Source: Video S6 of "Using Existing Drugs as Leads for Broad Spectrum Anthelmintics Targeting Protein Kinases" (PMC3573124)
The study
The authors classify protein kinases across nematode species, match them to existing compounds listed in DrugBank, and test such compounds on the free-living worm C. elegans and on parasitic nematodes, including Haemonchus contortus, a blood-feeding parasite.

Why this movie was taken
It is one of the example recordings from the H. contortus larval development assay. About 20 first-stage (L1) larvae were placed per microtiter well in 50 µl of nematode medium with fecal slurry, plus compound 5 (K-252a, a kinase inhibitor) dissolved in DMSO. The text says these videos were taken at 20 µM, the highest dose tested. Wells with DMSO only were the controls for scoring motility; a separate control movie exists. Larvae were also checked by eye 72 hours after treatment for altered movement or shape; whether this clip was recorded then is not stated. Single view, a round lit field on black, with no fluorescent marker described and no labels, clock or scale bar. Frame interval and scale are not given.

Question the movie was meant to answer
How do H. contortus larvae move and look in the presence of compound 5?

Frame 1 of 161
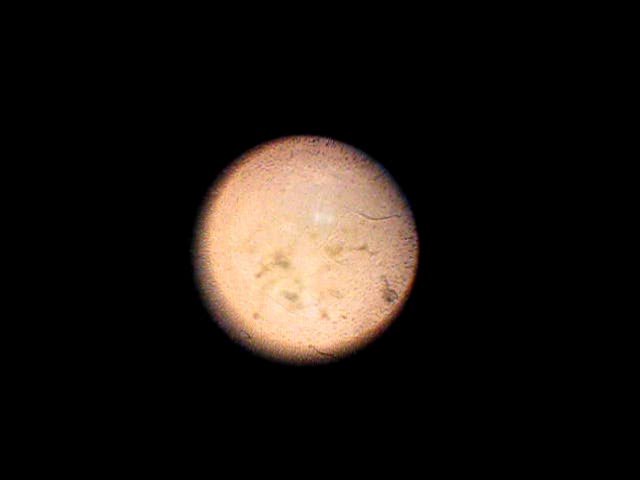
This is a microtiter well of *Haemonchus contortus* larvae, the free-living young of a blood-feeding parasite, in medium with fecal slurry, whose material probably makes up the grains and diffuse clumps around them. First-stage larvae normally feed on microbes in feces, then moult through L2 to the infective L3. As in other nematodes, they move by contracting dorsal and ventral body-wall muscles alternately against a pressurised body cavity and elastic cuticle; excitatory cholinergic and inhibitory GABA motor neurons coordinate the bends, which travel along the body as waves.

Compound 5, K-252a, is a staurosporine relative. In mammalian enzyme assays it half-inhibits PKC, PKA and PKG at about 0.02 µM each (PMC1978012), far below the 20 µM used here. It could therefore disturb neurotransmitter release, muscle contraction or development, and movement alone will not say which target is responsible.

The clearest larva, near the edge of the view, is slender, held in a shallow bend and as wide as larvae in the separate control clip. A fainter, pale arc beside the fecal clump near the middle could be a second larva. Two small dark curves at the lower margin are not larvae: the same shapes sit in the same place in the control and other drug wells, so they belong to the optics. The clear larva is neither coiled nor obviously shrivelled, but a gentle curve fits both a swimming stroke and a paralysed body, so only later frames can show whether its muscles are working.

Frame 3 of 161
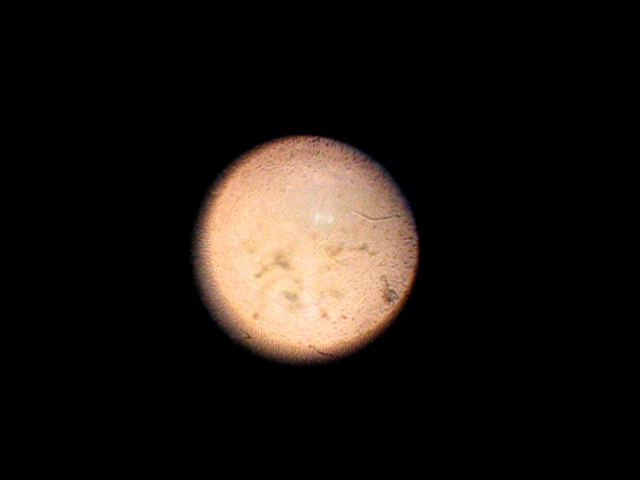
The clearest larva stays where it was, with no stroke and no advance: its shallow bend keeps the same depth and place along the body. Its faint ends look slightly longer only because the first frame is softer than those that follow, so this says nothing about its muscles or about which end is the tail.

The pale arc beside the central clump also holds its shape. A swimming nematode would be expected to bend alternately to both sides, but in the control clip a single swing takes many frame steps, so two steps are too short to call any larva paralysed.

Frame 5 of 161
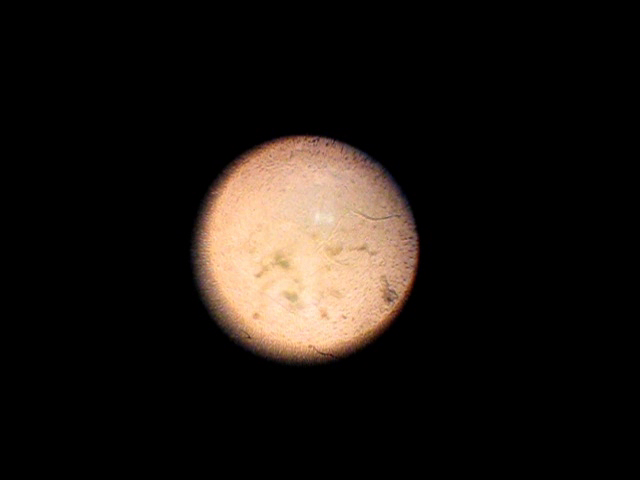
The clearest larva shows no movement over this interval. It keeps the same shallow bend in the same place, with no travelling wave or reversal. The pale arc beside the central clump is now easier to make out as a narrow, double-edged curve about half as long as a control larva, with one end running up to the clump; it also holds still.

A fixed posture could mean that compound 5 has suppressed motor-neuron output or muscle contraction, but a pausing or dead larva could look the same. The interval is much shorter than one swing of a control larva, so it cannot separate these. The clearest larva's smooth, extended outline argues against a strong, sustained contraction of one side, which would probably coil it.

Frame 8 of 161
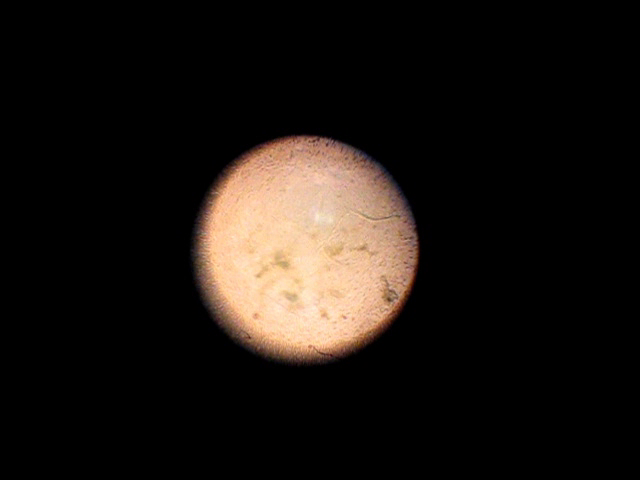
The clearest larva still shows no working stroke. Its shallow bend stays in the same place and no contraction wave passes along it; the pale arc beside the central clump is also unchanged. This is compatible with compound 5 suppressing motor-neuron output or muscle contraction, but a resting or dead larva would look the same.

A faint, pale line runs on from the larva's tapered end, turning toward the fecal clump nearer the middle of the well. It could be more of the same body lying at a different focus, a second transparent larva touching it, or a strand in the well. The taper is therefore not a safe sign of the tail, and the larva's full length and posture are less certain than I implied. The line also holds its position, so it gives no evidence of active movement.

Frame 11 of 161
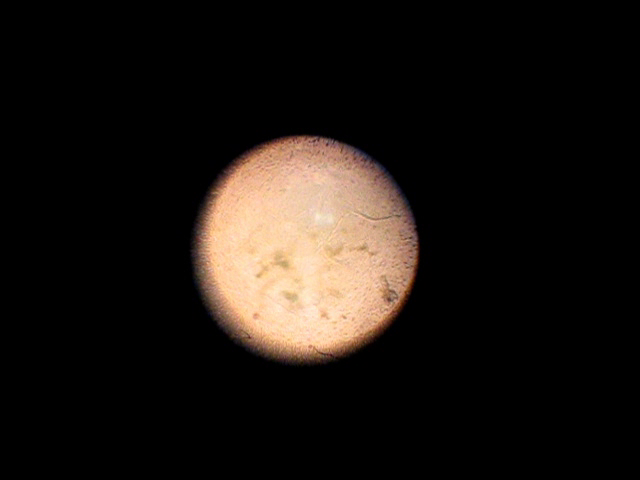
The clearest larva makes no visible stroke over this interval either. Its shallow bend stays fixed and its outer end does not advance, so there is still no sign of alternating dorsal and ventral muscle contraction. The pale arc beside the central clump has not moved. The stillness fits loss of motor output or muscle contraction under compound 5, but it equally fits rest or death.

The pale line shows slightly more clearly as a narrow, double-edged strip that meets the larva's tapered end. Paired edges could be the two sides of a transparent body, perhaps more of the same larva or a second one, but a fibre would also look like this. Because nothing along this whole line has moved, even calling its darker part a larva rests on shape and width alone; a bend or wave passing along it would show that it is a living worm.

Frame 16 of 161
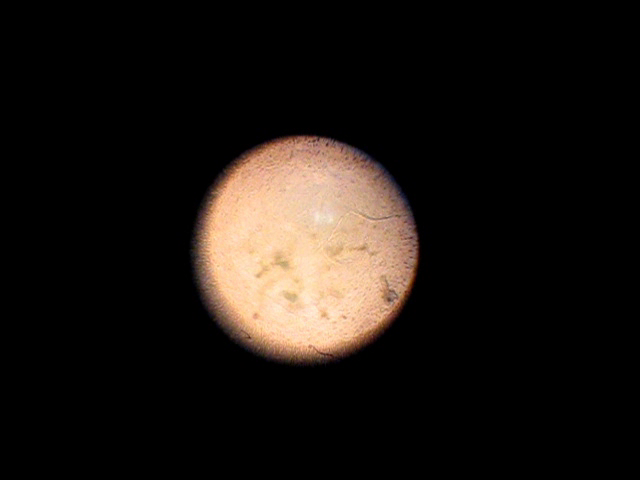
The clearest larva still shows no muscle-driven movement: its bend stays in place and no wave passes along it. The pale arc beside the central clump may have drawn very slightly closer to it, but by only about a tenth of a body width, too little to call activity. Paralysis, rest and death remain alike under compound 5.

The pale strip and the darker part meet at a rounded turn, which could make them one continuous body holding two opposite bends, as if undulation had stopped partway. Size speaks against this: the dark part alone is about as long as the longest larvae measured in the control clip, and the strip is nearly as long again. Two larvae, or a larva lying against a fibre, therefore fit at least as well as one worm.

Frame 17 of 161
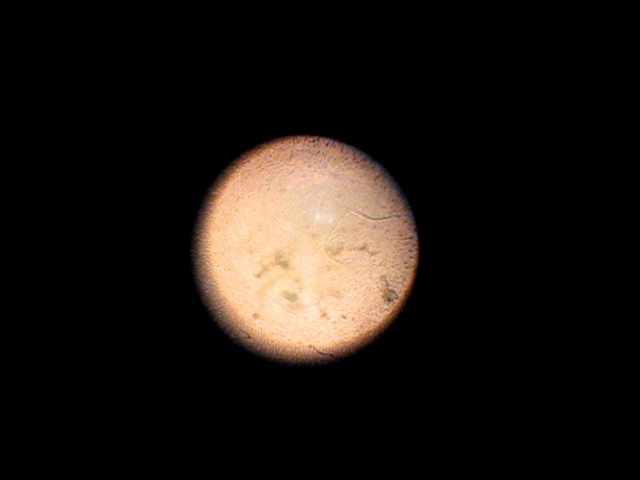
The clearest larva again makes no visible stroke and keeps the same bend, and the pale arc beside the central clump does not move, so body-wall muscle activity remains undetected under compound 5. One frame step is too short to add much to the case for paralysis.

The idea that the dark part and the pale strip form one long worm now looks weaker. The dark part's edge runs faintly straight on past the turn, as if two structures meet or cross there instead of one body bending. This agrees with their lengths, since each is roughly the length of a whole control larva, so two larvae touching or a larva against a fibre is the simpler reading.

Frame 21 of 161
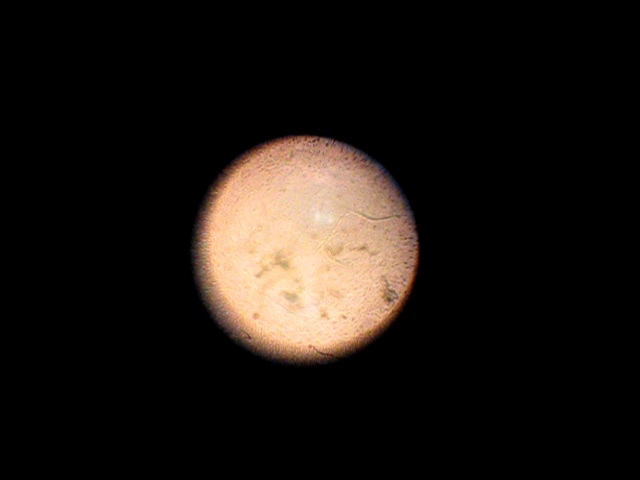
The clearest larva still shows no muscle-driven movement: its bend keeps the same depth and place and no wave passes along it. The pale arc beside the central clump has drawn a little closer to the clump since frame 11, by about a fifth of a body width, while the clearest larva has not shifted measurably. Such a small change could be weak bending or the slurry settling around a passive strand.

The faint straight edge running past the turn remains, which favours two structures meeting or crossing there over one long worm. The pale strip stays just as fixed as the darker part, so neither yet shows the movement that would identify it as a living nematode.

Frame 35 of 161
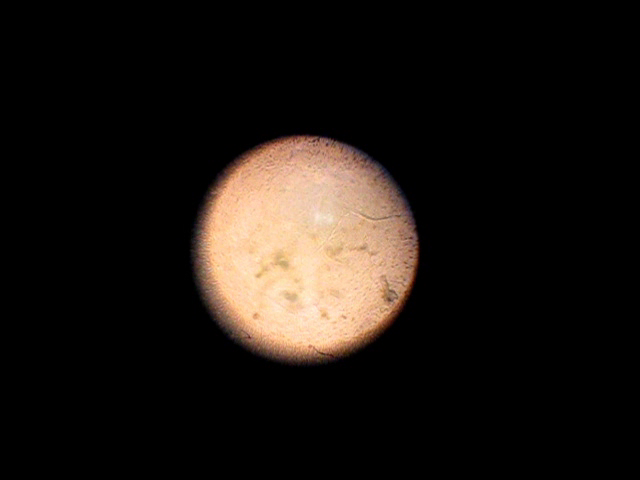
One slender body in the well is slowly changing posture. The pale arc beside the central clump curls closer to it, by about a quarter of a body width over this interval, and its free end no longer reaches as far; the neighbouring slurry piece stays put, so drift of the whole well does not explain it. This is far weaker than swimming, but it could be a larva whose muscles still pull feebly. A fibre shifted by something hidden in the slurry would look similar.

The clearest larva makes no such change: it keeps the same bend, with no wave or head twitch. In the control clip some larvae swing from one bend to the opposite one in about 20 frames, so a larva swimming like that would have shown a stroke here. Frame rates of the two clips may differ, and the clearest larva may still be resting, paralysed or dead.

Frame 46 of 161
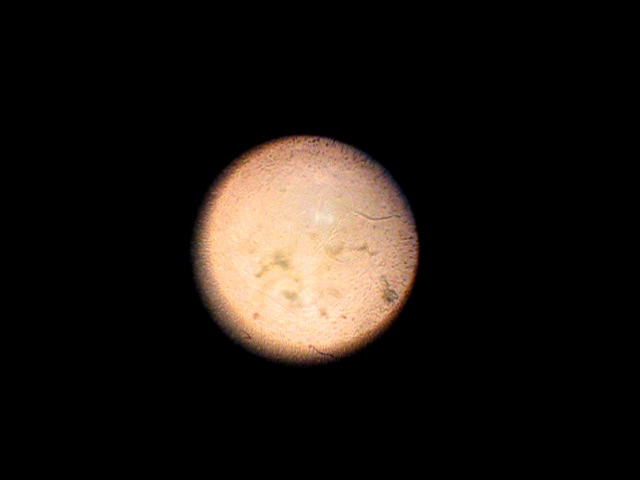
Something begins to move in the slurry near the lower centre of the well. From about frame 40 a faint wavy strand there starts shifting toward the centre, and several nearby specks and clumps shift with it by up to about half a body width, while material nearer the edge of the view stays still. So local a start suggests that a larva partly hidden in the slurry is pushing slowly against it, although loosening or settling debris is not excluded.

The clearest larva takes no part: it keeps the same bend, with no wave or head twitch, and the pale strip stays in its path. Compound 5 therefore leaves at most slow, weak movement in this view. In the control clip about ten larvae are visible and most coil, uncoil or swing within a similar number of frames, whereas nothing swims through the field here.

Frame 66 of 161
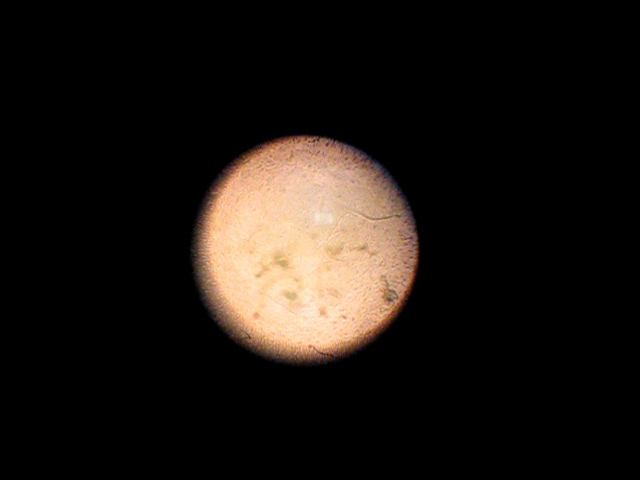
The slow disturbance near the lower centre of the well continues. The faint strand has moved on by more than one body width during this interval, and the slurry speck beside it is now displaced by nearly one body width from its start, while the grains near the edge of the view do not move. The pale arc beside the central clump has also curled a little tighter. Two places moving at their own pace fit weak, uncoordinated pulling by larvae in the slurry better than drift of the whole well, though neither shows a travelling wave.

The clearest larva stays in the same open bend, with no twitch or net advance. An open curve does not measure muscle tone: worms under a cholinergic agonist look shortened and those under piperazine lengthened, while ivermectin-treated *C. elegans* can be stationary yet respond to prodding (PMC3990606). Without a length before treatment or a touch test, this posture cannot say which state the larva is in.

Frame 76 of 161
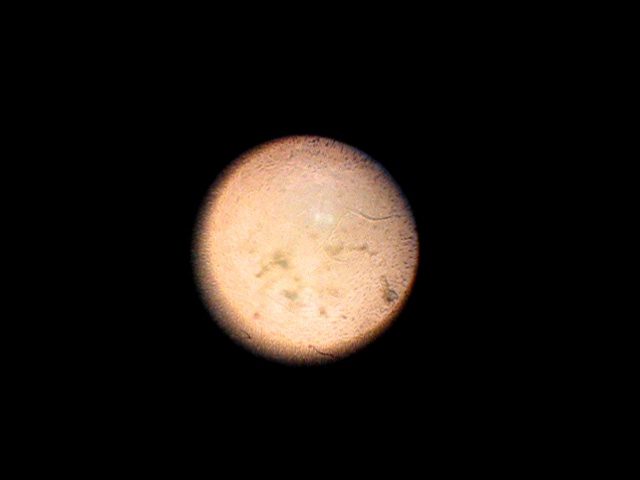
The slurry near the lower centre keeps being displaced slowly, and the speck there is now about one body width from its starting place. The faint strand no longer reaches so far outward, and a small rounded shape begins to show where it was heading, perhaps part of a larva coming into focus or the edge of a slurry clump. The pale arc beside the central clump pauses, holding its tighter curl.

The clearest larva keeps the same bend along its dark part, with no wave or head twitch. Signs of life such as pharyngeal pumping are too small to see here. A response to touch would show that a still larva is alive, though failure to respond would not separate deep paralysis from death.

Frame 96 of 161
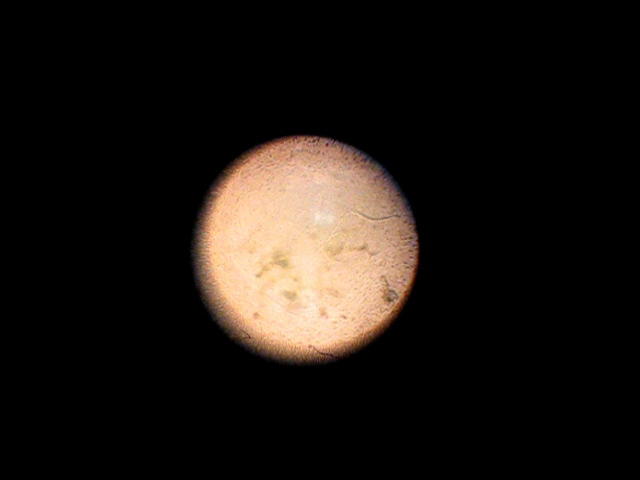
The slow movement in the slurry reverses and spreads. From about frame 80 the displaced speck near the lower centre begins to return toward its starting place, while a faint shadow above the left-hand clump starts to shift sideways. A push that relaxes is what a larva bending and easing off inside the slurry could produce, although an elastic rebound of the debris would look alike. The small rounded shape near the lower centre settles close to the large clump there, and the pale arc beside the central clump holds its curl.

The clearest larva keeps its bend at the same depth and place, with no wave or head twitch, and nothing swims into view. If compound 5 is responsible, weakened drive anywhere from motor neuron to muscle would fit this mix of stillness and slow shifting, and it cannot be credited to a particular kinase.

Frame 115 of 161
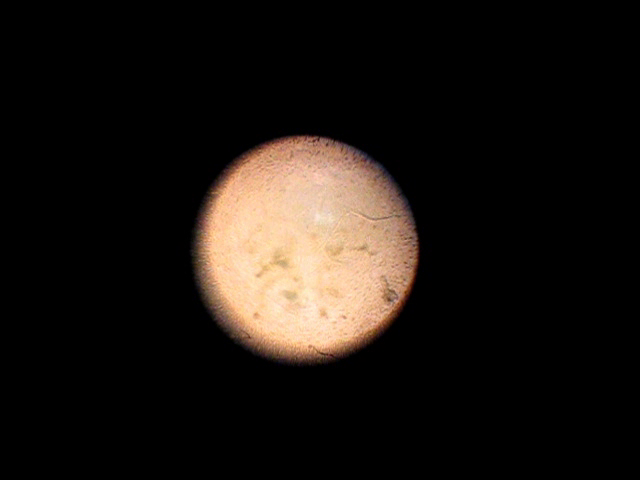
The pale, slender body beside the central clump reverses direction: its free part swings away from the clump by about a third of a body width, undoing part of the tightening seen earlier. The piece of slurry just beside it does not move, so the change belongs to this body and its immediate surroundings. Slow bending one way and then the other is what a weakly active larva would do, though no wave travels along it and a passive strand pushed by something hidden is possible.

The clearest larva keeps its bend, with no wave or head twitch. Near the turn, its dark part looks paler and double-edged, much like the strip it meets. Control larvae show that one animal can be pale toward the middle of the view and dark toward its edge, so the different shading is weak evidence for two structures; the length of the line and the straight edge past the turn are better evidence for two. Its overall shape cannot be read as a deformity caused by the drug.

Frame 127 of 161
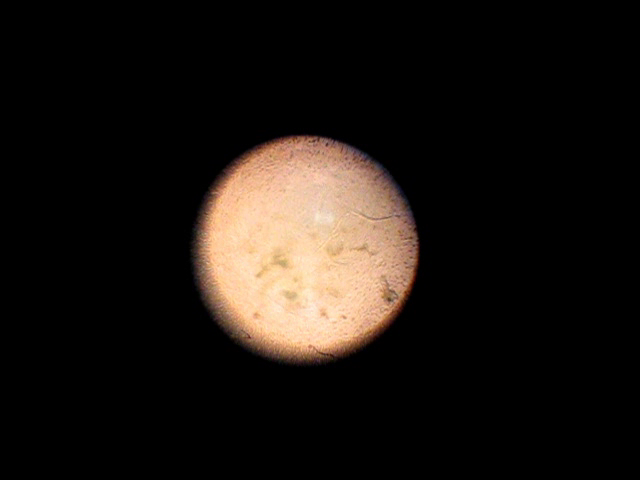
The slender body beside the central clump goes on swinging outward, faster than before: its free part moves by more than half a body width in these twelve frames. It now stands further from the clump than at the start of the movie, so it is not merely relaxing to its first posture. This strengthens the case for a living larva bending slowly with one end held in the slurry, while any driven fibre would need a continuing push.

The clearest larva keeps the same bend, with no wave or head twitch, and the pale strip keeps its path while its contrast changes. Larvae in the same well may therefore differ in how much movement remains under compound 5, if the long line is a larva. Nothing here shows whether the compound has stalled development.

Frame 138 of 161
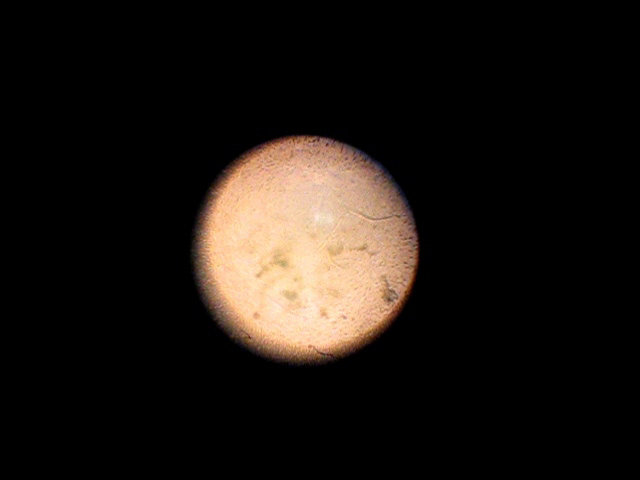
The slender body beside the central clump swings out further, by about three-quarters of a body width over this interval, and now points clearly away from the clump instead of curling under it. The edge of the clump next to its inner end has also begun to shift, so the body seems to be coupled to the slurry it touches. Some slow muscle-driven movement therefore probably persists under compound 5, but with no alternating strokes and no progress through the medium.

The clearest larva keeps the same bend, with no wave or head twitch. DMSO and slurry alone do not explain so little movement, because most larvae in the control clip coil, uncoil and swing. In other work, DMSO up to 1.3% did not reduce larval development in mixed cultures including *H. contortus* (PMC11936094). Slowing by the compound is thus the likelier explanation, although one control larva also barely moves, so the stillness of a single animal proves little.

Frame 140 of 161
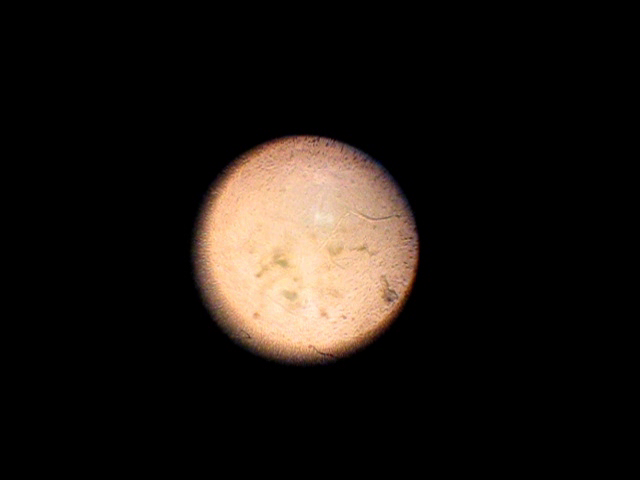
The slender body beside the central clump continues its outward swing, but two frame steps add only a small fraction of a body width. The clearest larva shows no change, with no contraction wave or head twitch. So short an interval adds little beyond confirming that the slow movement is continuous and not a brief twitch.

The faint straight edge past the turn is present in each of these frames, while the pale strip still meets the dark part at the same place. That makes the edge a real feature, probably a second structure crossing or meeting the larva there, though refraction where a transparent body bends is not excluded.

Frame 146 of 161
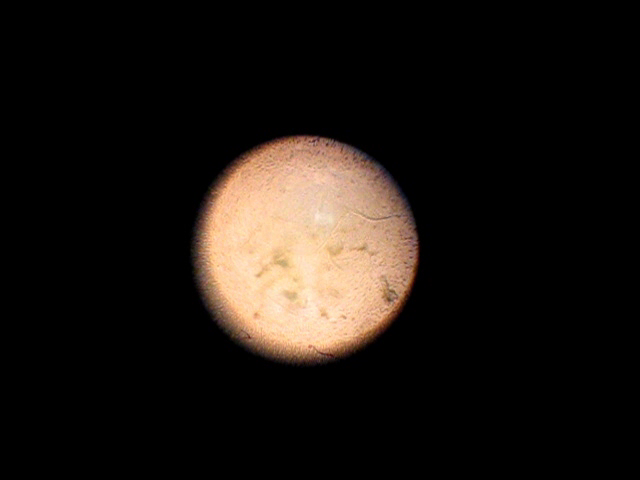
The slender body beside the central clump keeps swinging outward, by about half a body width in six frames, and the clump edge at its inner end is being displaced. It remains the clearest candidate for a living, weakly moving larva in this view. Its swing is slow and one-way over this interval, unlike the control larvae, which bend to both sides in a similar number of frames to the whole swing.

The clearest larva is motionless beside it, with no wave or head twitch; the join with the pale strip fades and returns in place, which is flicker and not a body separating. The boundary of the lit field is probably the limit of the microscope's view and not the well wall, because the same optical marks sit beside it in every well of the series. Active larvae could therefore lie outside it, and the result applies only to the few bodies in view.

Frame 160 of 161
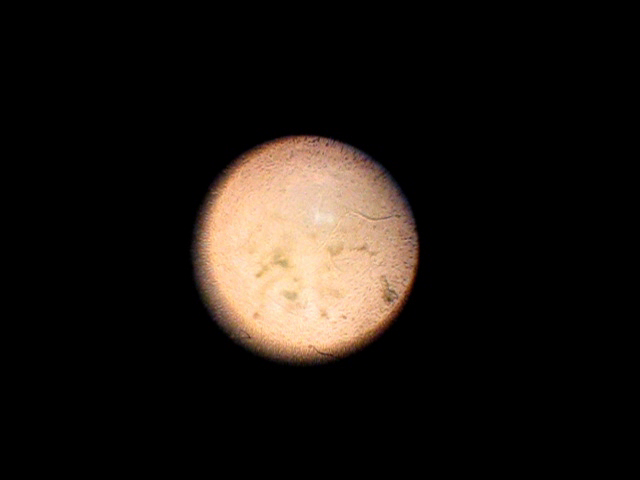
The slender body beside the central clump has swung further still as the clip ends, and its free part now lies about three body widths from its most curled position. The edge of the clump has moved by about a body width where the two meet. The clearest larva, by contrast, keeps the same bend with no travelling wave or head twitch; the small dark spot at its outer end comes and goes with the image and is no sign of a head.

Across the clip, then, no body at 20 µM compound 5 swam, crawled or showed a travelling wave, but the well is not wholly still. Slow bending of one slender body and shifting slurry near the centre suggest that feeble muscle activity remains in at least one larva, while the clearest one could be paralysed, resting or dead. This fits strongly reduced motor output or contraction, perhaps through several kinases at once. A touch test on the motionless larva would be the most useful next step.

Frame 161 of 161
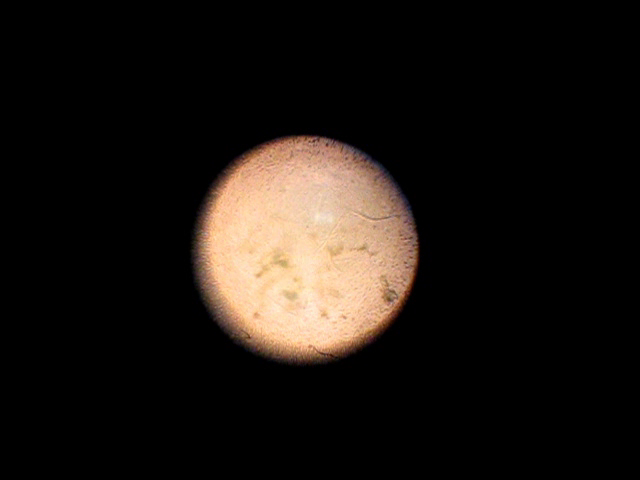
The larvae show no visible change in this last frame step. The clearest one keeps the same bend, and the dark spot at its outer end has already faded, which confirms that it was flicker and not a head. The slender body beside the central clump keeps its outward posture; one step is too short to show whether it is still swinging.

The clip therefore ends with no swimming or crawling under compound 5, with slow bending of one probable larva, and with paralysis, rest and death unresolved for the clearest one. Damage to the cuticle, gut or muscle would be too fine to see here, and changes made before recording began are not shown.

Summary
*Haemonchus contortus* larvae move when motor neurons drive dorsal and ventral body-wall muscles alternately against a pressurised body, sending bends along the worm. Compound 5 (K-252a), a broad kinase inhibitor, could disturb motor output, contraction or general health. No body in view swam, crawled or showed a travelling wave. The clearest candidate larva held the same open bend from frame 1 to frame 161, with no measurable shift. The well was not wholly still, however. A pale, slender body beside the central fecal clump curled slightly closer to it up to about frame 66, paused, then swung outward from about frame 100, moving its free part by about three body widths and nudging the clump. From about frame 40, a faint strand and slurry specks near the lower centre also shifted, and one speck partly returned after about frame 80. Grains nearer the edge stayed put, so drift of the whole view is not the cause; feeble bending by larvae in the slurry is the likeliest one, though settling debris or a pushed fibre is possible. The two dark curves at the lower margin are marks in the optics, because they recur in every *H. contortus* clip. No real time can be given because the frame interval is unknown.

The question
The movie answers largely yes for movement. With compound 5, larvae in view are almost motionless: over 160 frames, slow change touched about 2% of the field, against about 42% in the control clip, where about ten larvae are visible and most coil, uncoil and swing. The same measure gave about 0.2% with compound 6 and 11% with compound 8. Frames 1, 66, 127 and 160 show both the fixed larva and the slow swing of the other body. The comparison supports loss of vigorous movement under compound 5, but it is one view per well, frame rates may differ, and one control larva also barely moved. The clip cannot separate paralysis, death and rest in the still larva, nor say which kinase is involved. The visible bodies look slender and openly curved, without tight coils or obvious shrivelling; fine damage and stalled development are beyond it.

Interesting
First, movement seems greatly slowed but perhaps not abolished. The slow swing could come from weak or poorly coordinated muscle drive, from a dying larva, or from passive slurry. Confidence that something really moved is high; that a larva's muscles moved it, moderate. Higher magnification, touch, and washout would test responsiveness and recovery.

Second, few larvae are visible although about 20 were added, and fewer than in the control view. Some may have died and broken down, but pale larvae hidden in slurry or lying outside the view are a simpler explanation. The low count is fairly certain; any loss is a guess. Whole-well counts with a viability stain, against DMSO, would test it.

Third, the dark part of the long line and the pale strip meeting it are each about the length of a longer control larva, and a faint straight edge continues past their meeting point. Two larvae touching, or one lying against a fibre, fit better than one very long worm. Confidence is moderate. Focusing through the line and finding heads, tails and guts would decide.

